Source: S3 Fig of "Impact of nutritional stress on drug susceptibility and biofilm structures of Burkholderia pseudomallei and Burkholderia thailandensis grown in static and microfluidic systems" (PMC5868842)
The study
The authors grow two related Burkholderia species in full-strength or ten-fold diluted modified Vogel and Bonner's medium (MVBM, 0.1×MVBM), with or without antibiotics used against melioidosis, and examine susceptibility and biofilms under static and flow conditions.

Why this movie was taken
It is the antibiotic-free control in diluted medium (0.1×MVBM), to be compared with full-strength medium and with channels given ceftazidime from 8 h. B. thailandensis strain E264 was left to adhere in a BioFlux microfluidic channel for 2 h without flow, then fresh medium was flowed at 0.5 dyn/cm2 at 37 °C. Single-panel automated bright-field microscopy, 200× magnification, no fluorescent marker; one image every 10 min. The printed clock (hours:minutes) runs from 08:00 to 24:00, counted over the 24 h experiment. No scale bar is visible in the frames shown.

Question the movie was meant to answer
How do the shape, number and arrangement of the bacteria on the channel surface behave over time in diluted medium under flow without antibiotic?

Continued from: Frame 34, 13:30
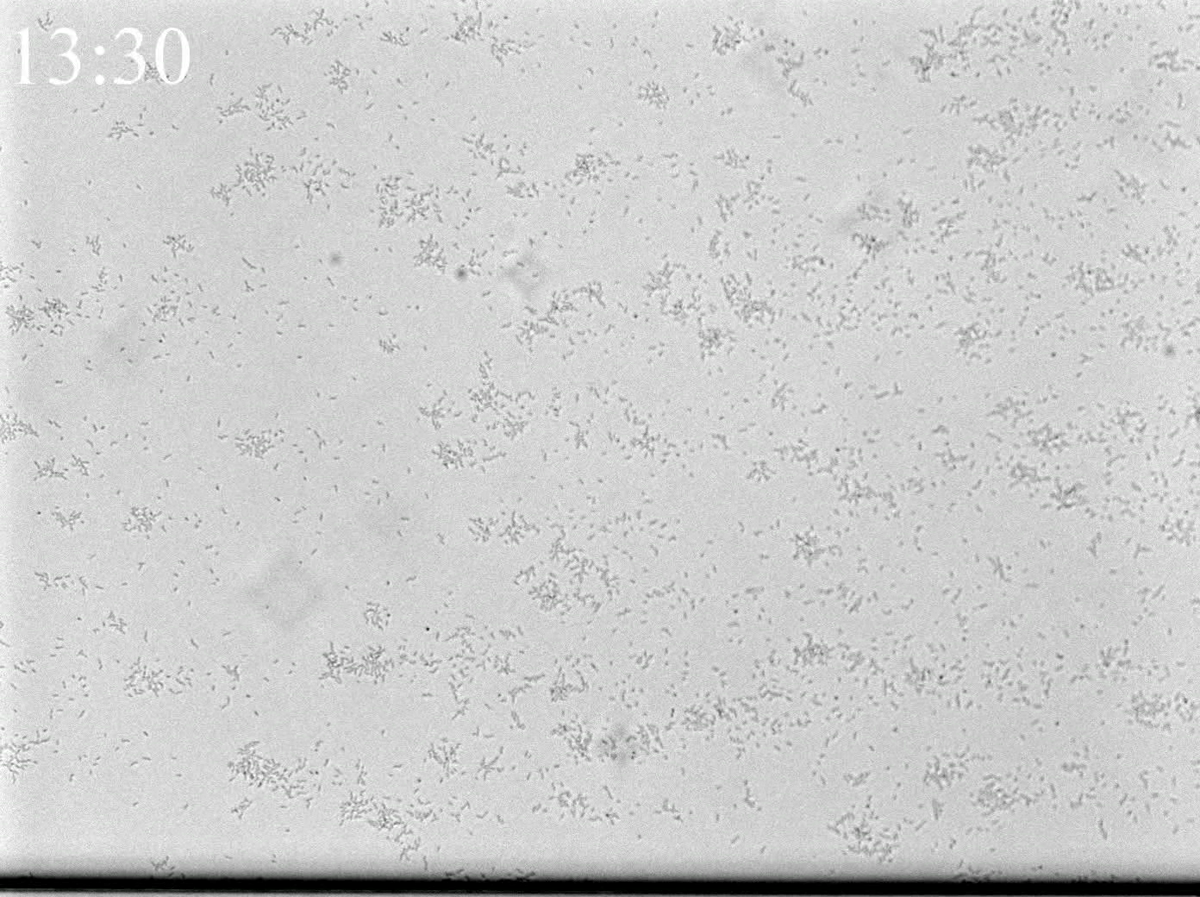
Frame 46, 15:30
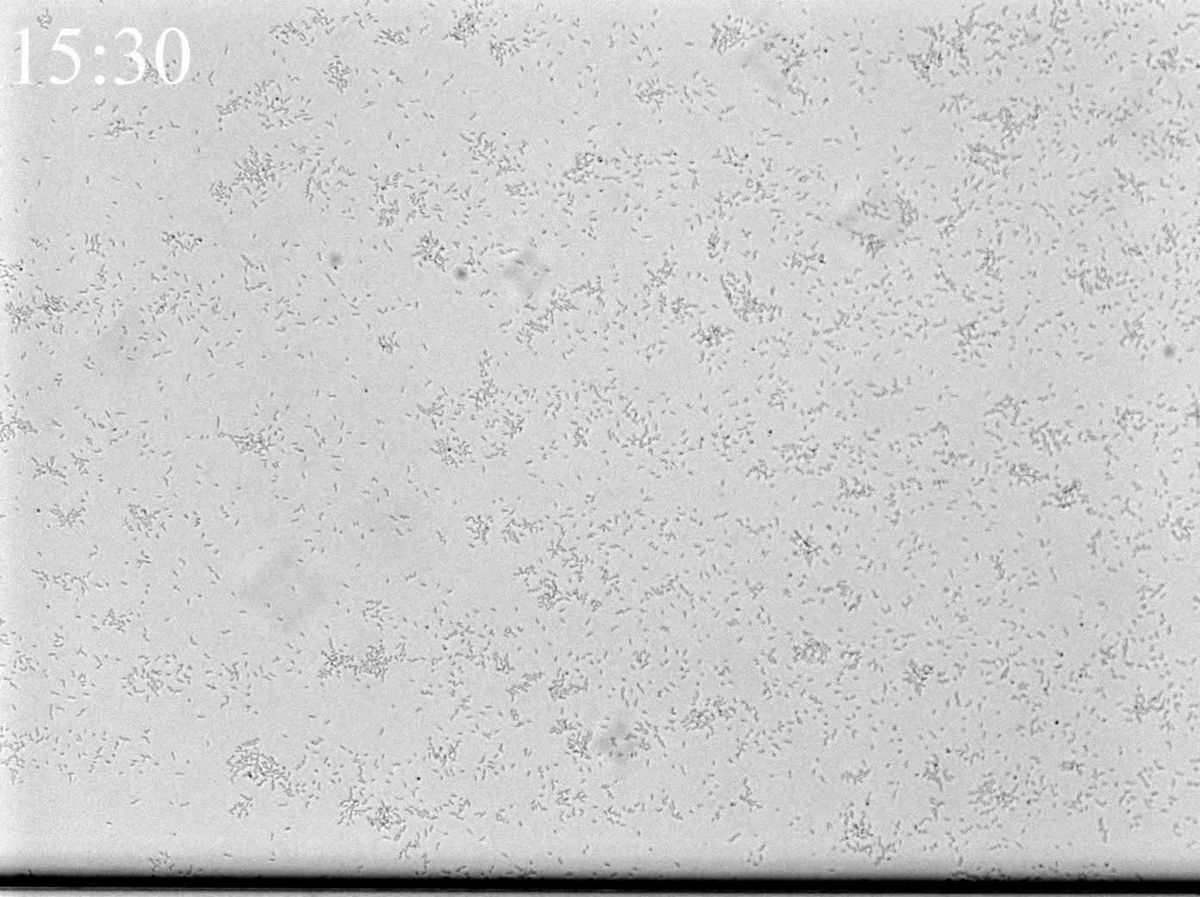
The founder microcolonies are now giving up cells while the wall between them fills, so *B. thailandensis* is moving toward an open, single-cell layer rather than a stacked biofilm. Over these two hours scattered short rods increase by about half, without a detachment burst, more slowly in proportion than before. Several clusters on the crowded side become thinner or break into separate rods, with their remnants still anchored in place. Separation of sisters after division, followed by release or short-range displacement, would explain both changes, though individual cells cannot be traced from cluster to new site.

The sparse side gains conspicuously, with small colonies there now trailing cells in the same direction as the others, while narrow barer lanes persist between trails. Local shedding and recapture along the flow fits this pattern, but the general filling also suggests supply from beyond the field. The density gradient is therefore less marked than at 13:30.

Most cells stay short, so division continues to keep pace with elongation. One exception lies in a small star-shaped cluster on the crowded side, where a dark, straight structure, already about three rod lengths long at 13:30, reaches about four by 15:30. It could be a rod elongating without septation, end-to-end sisters or a crystal. Lean medium may favour dispersal, but that needs the full-strength comparison.

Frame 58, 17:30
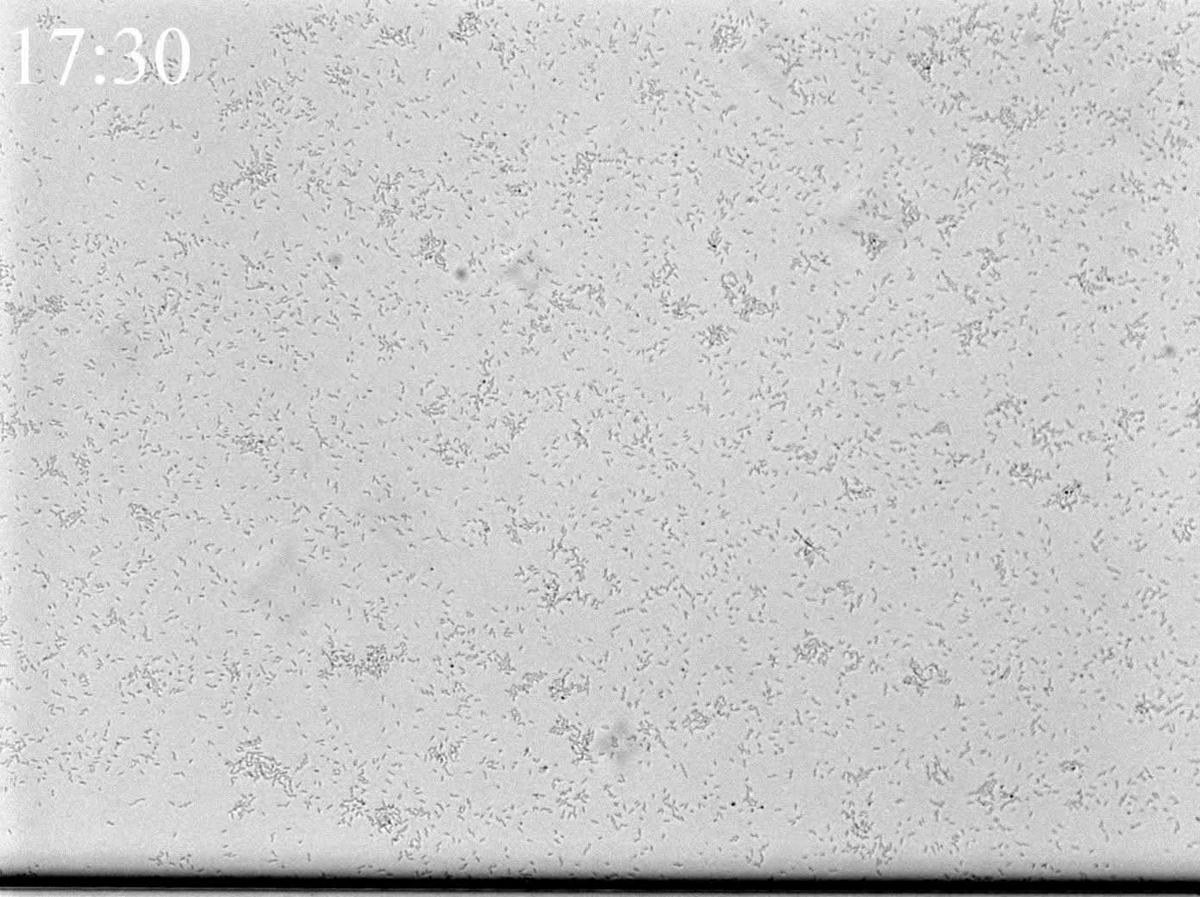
The population is evening out: the formerly sparse side gains short single cells steadily, by about half, while the crowded side gains nothing overall and several of its clusters thin further. There, division and arrival are probably now balanced, and toward 17:30 slightly outweighed, by departure. Because the barer lanes and density gradient have largely faded, shedding from visible clusters alone no longer seems enough. Cells arriving from colonies elsewhere in the channel probably contribute, although division among recent settlers could too.

The straight, dark structure in the small star-shaped cluster lengthens a little further and by 17:30 continues into a line of thinner rods. Darker and paler stretches along it look like cells joined end to end, so a chain of rods that have not let go is now likelier than a crystal, though one unusually long cell remains possible. The other cells remain short, so septation is not generally failing.

Dark spots recur in a few surviving clusters, suggesting some tilted or upright cells. The pale dot left beside the stepped chain had darkened again, and at 16:20 its darkness halves a second time while a dot stays in place. Repeated lengthening and loss of an upper daughter by one pole-held cell would explain this. The layer is still essentially flat.

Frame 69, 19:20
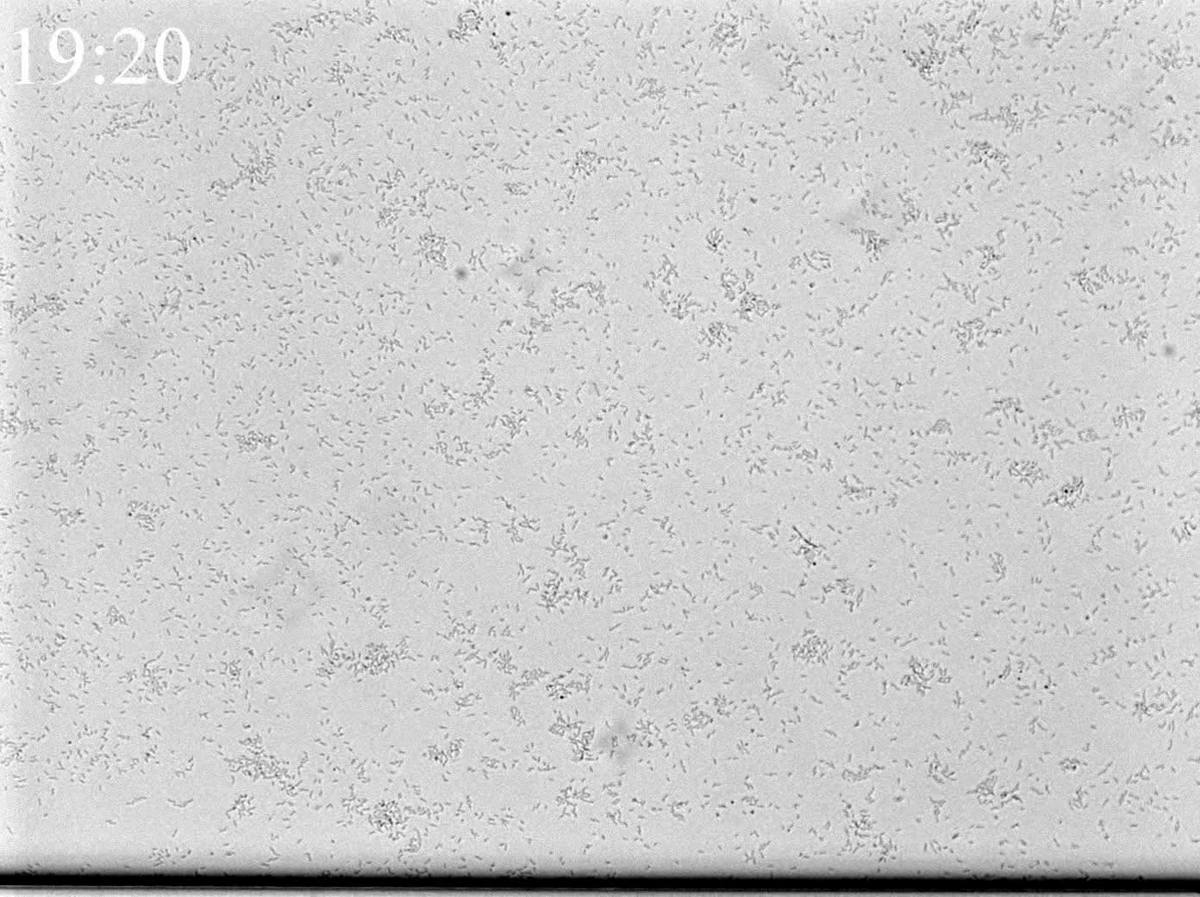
The surface population passes its peak and begins a slight net loss. Scattered cells are most numerous around 18:00 to 18:30, and by 19:20 they are nearly a tenth fewer. The formerly sparse side still gains a little until about 18:30, then stops, while the crowded side loses about a fifth of its scattered rods from 17:30 to 19:20 and its wall looks barer between clusters. The change is gradual, without a detachment burst, so arrival and division are now slightly exceeded by departure.

Many cluster remnants keep their sites while scattered rods around them turn over. Cells inside clusters may be better anchored by neighbours or unseen matrix, whereas isolated cells are more readily released. Nutrient limitation could also slow division, but neither cause can be tested here.

The straight structure in the star-shaped cluster lengthens only slightly, to about five rod lengths, and begins to bow, with a pale gap between its upper and lower parts. A row of joined cells would bend like this, whereas a rigid crystal should not. Surrounding rods remain short, showing no general septation failure. Dark spots still come and go; one stands at the edge of this same cluster from about 18:00 to 19:20, consistent with an upright cell.

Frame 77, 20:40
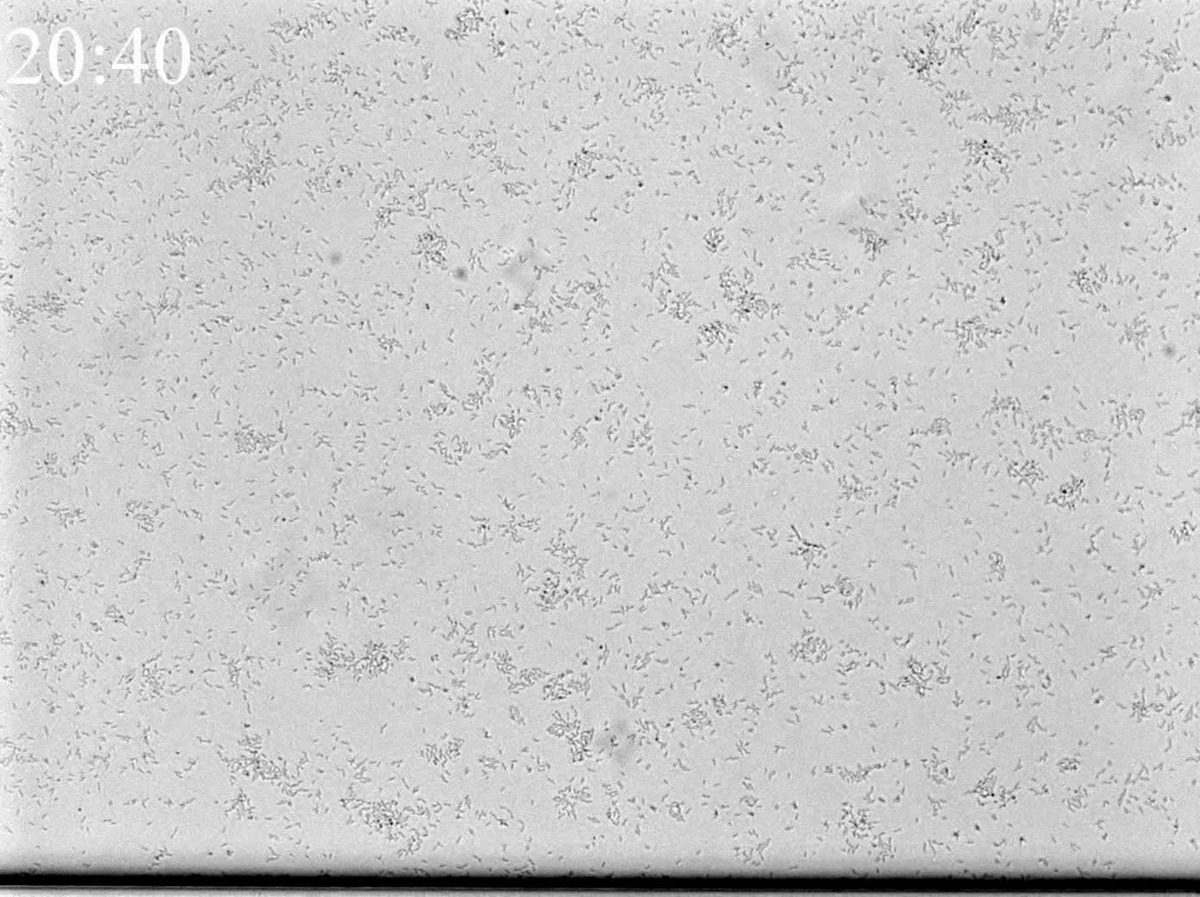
The population has tipped into clearer net loss of its scattered cells, while the cells that stay form small groups. From 19:20 to 20:40 single rods thin by about a sixth, most on the formerly sparse side, gradually and with no sudden stripping. Yet the wall area covered by bacteria hardly changes, because remaining rods become slightly longer and pairs, trios and small clusters grow more numerous and fuller. Cells still on the wall are therefore probably growing and keeping more of their daughters beside them. Continued growth makes a general halt in division an unlikely cause of the thinning; weaker attachment of single cells, or fewer cells supplied from elsewhere in the channel, fit better. In *Pseudomonas putida*, starvation triggers dispersal by lowering cyclic-di-GMP (PMC5741744), but nothing here shows that signal.

The microcolonies keep their sites, and several look fuller, supporting the idea that neighbours or unseen matrix improve anchorage; sharper contrast may exaggerate the gain.

Between 20:20 and 20:40 the straight structure gives way at its middle: its upper part swings aside and its lower part bends in the other direction. This argues strongly against a crystal. It behaves like long rods joined end to end whose sisters have just parted, so septation is delayed there rather than blocked. Other rods remain short.

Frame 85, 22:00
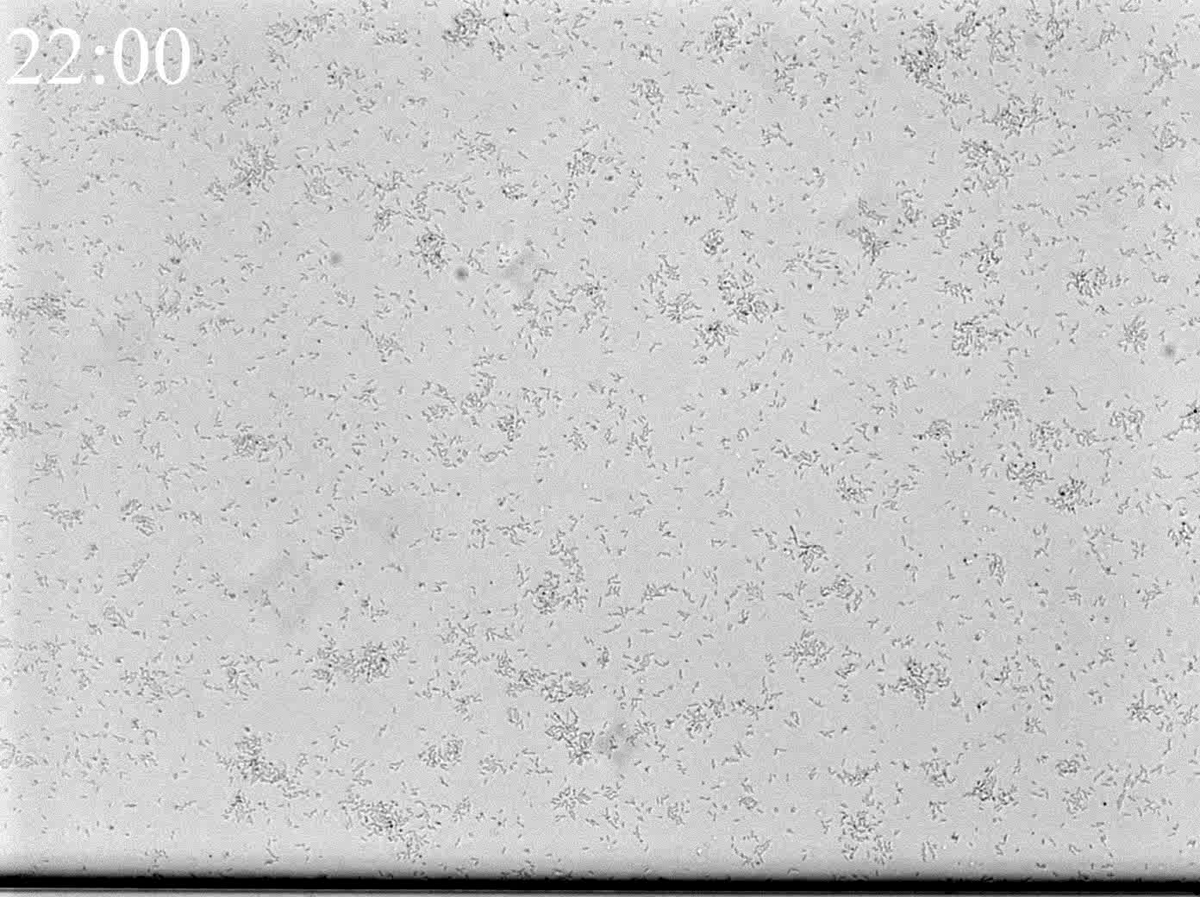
The *B. thailandensis* population keeps separating into two fractions: scattered cells leave, while cells in microcolonies stay. Single rods thin gradually until about 21:40, most strongly on the formerly sparse side and only slightly elsewhere, without a stripping event. By 22:00 the loss has stalled, and a few more small cells appear. Scattered cells are also being replaced faster: about four fifths keep their place from one image to the next, compared with nine tenths earlier. The remaining singles may be held less firmly, or new arrivals may be brief visitors.

The microcolonies as a group gain little further area, but a few become broader or fuller, including a fan of rods on the crowded side and a small rounded group near the star-shaped cluster. Daughters retained among their sisters are the likely source, although captured cells could contribute. Growth therefore probably continues, making weaker attachment or reduced supply of cells likelier causes of the thinning than a general halt in division.

Dark spots persist in several microcolonies, some at the same site for over an hour, so a few cells stay upright, but they are not accumulating into a tall biofilm. Most rods remain short. The two halves of the former straight structure stay apart, as separated cells would, and the lower half lies among a growing fringe of rods.

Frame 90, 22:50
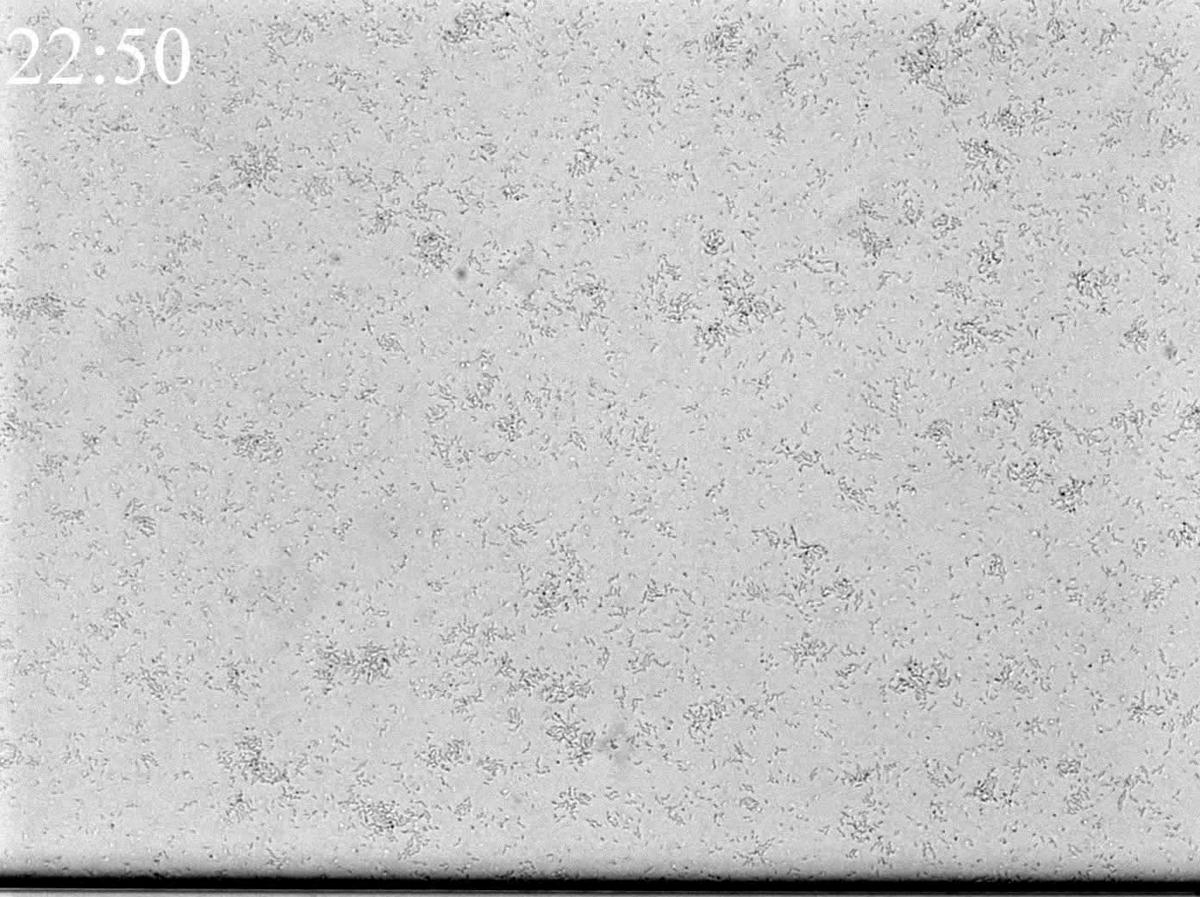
The *B. thailandensis* population keeps its anchored microcolonies, but its scattered cells become increasingly restless and then jump in number. From 22:00 the fraction of single cells still in place ten minutes later falls from about four fifths to under two thirds by 22:40, and the first bright, rounded dots appear among the rods. Then, within a single ten-minute step, small cells rise by almost a third at 22:50, about equally across the field and on wall left bare by the earlier thinning. Local division could not plausibly supply so many at once, and the founder clusters have not broken up to release them. The likeliest source is an influx of cells from elsewhere in the channel, perhaps after detachment there or a change in flow; the earlier rise in turnover suggests it was already building.

Many newcomers are faint or bright dots rather than crisp rods, so they may be end-on, or hovering just above the wall. Rods within clusters stay as sharp as before, so a focus shift is unlikely to explain them, though a small one cannot be excluded. Whether they have attached cannot be told from one image. If they stay, the net loss I described will have reversed through recruitment rather than growth.

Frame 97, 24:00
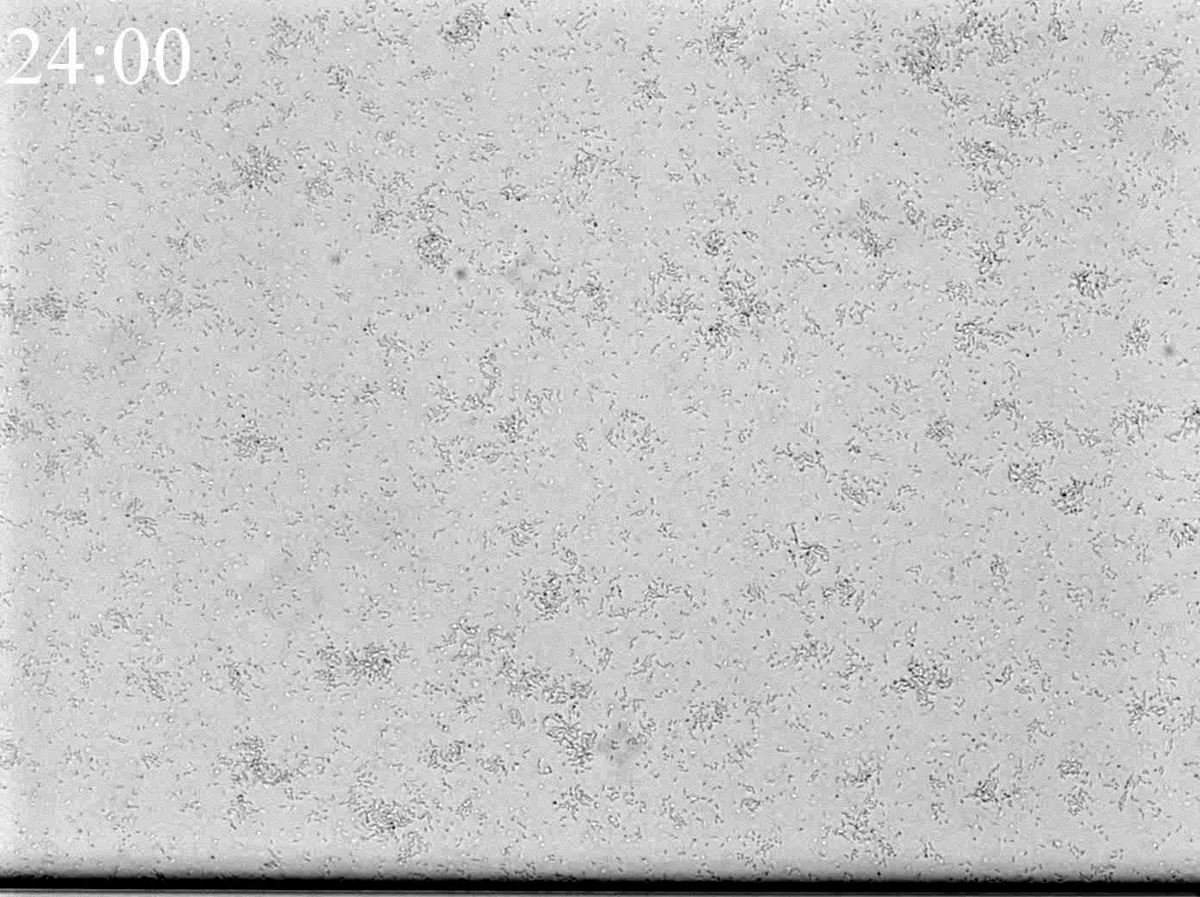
The *B. thailandensis* surface population ends the movie still split between anchored microcolonies and a changing scatter of single cells. The small cells that appeared at 22:50 stay abundant in every image to 24:00. Yet only a little over half of the single cells keep their place from one image to the next, compared with about nine tenths through most of the experiment. A continuing supply of loosely held or near-wall cells therefore fits better than one wave of firm attachment. A small lasting focus offset could still reveal some of them, although the rods in the clusters stay sharp.

Crisp, flat-lying rods between clusters do not recover and thin slightly in places, so recruitment has not clearly reversed their loss. Most microcolonies hold their sites; a few look compact with dark spots, probably tilted or upright cells, while one rounded group has loosened.

Most cells remain short. The separated halves of the former straight structure keep their places and neither becomes a long filament. Without drug, this lean-medium channel therefore ends with patchy, mostly flat colonies of still-dividing-size rods, without general filamentation or a thick biofilm.

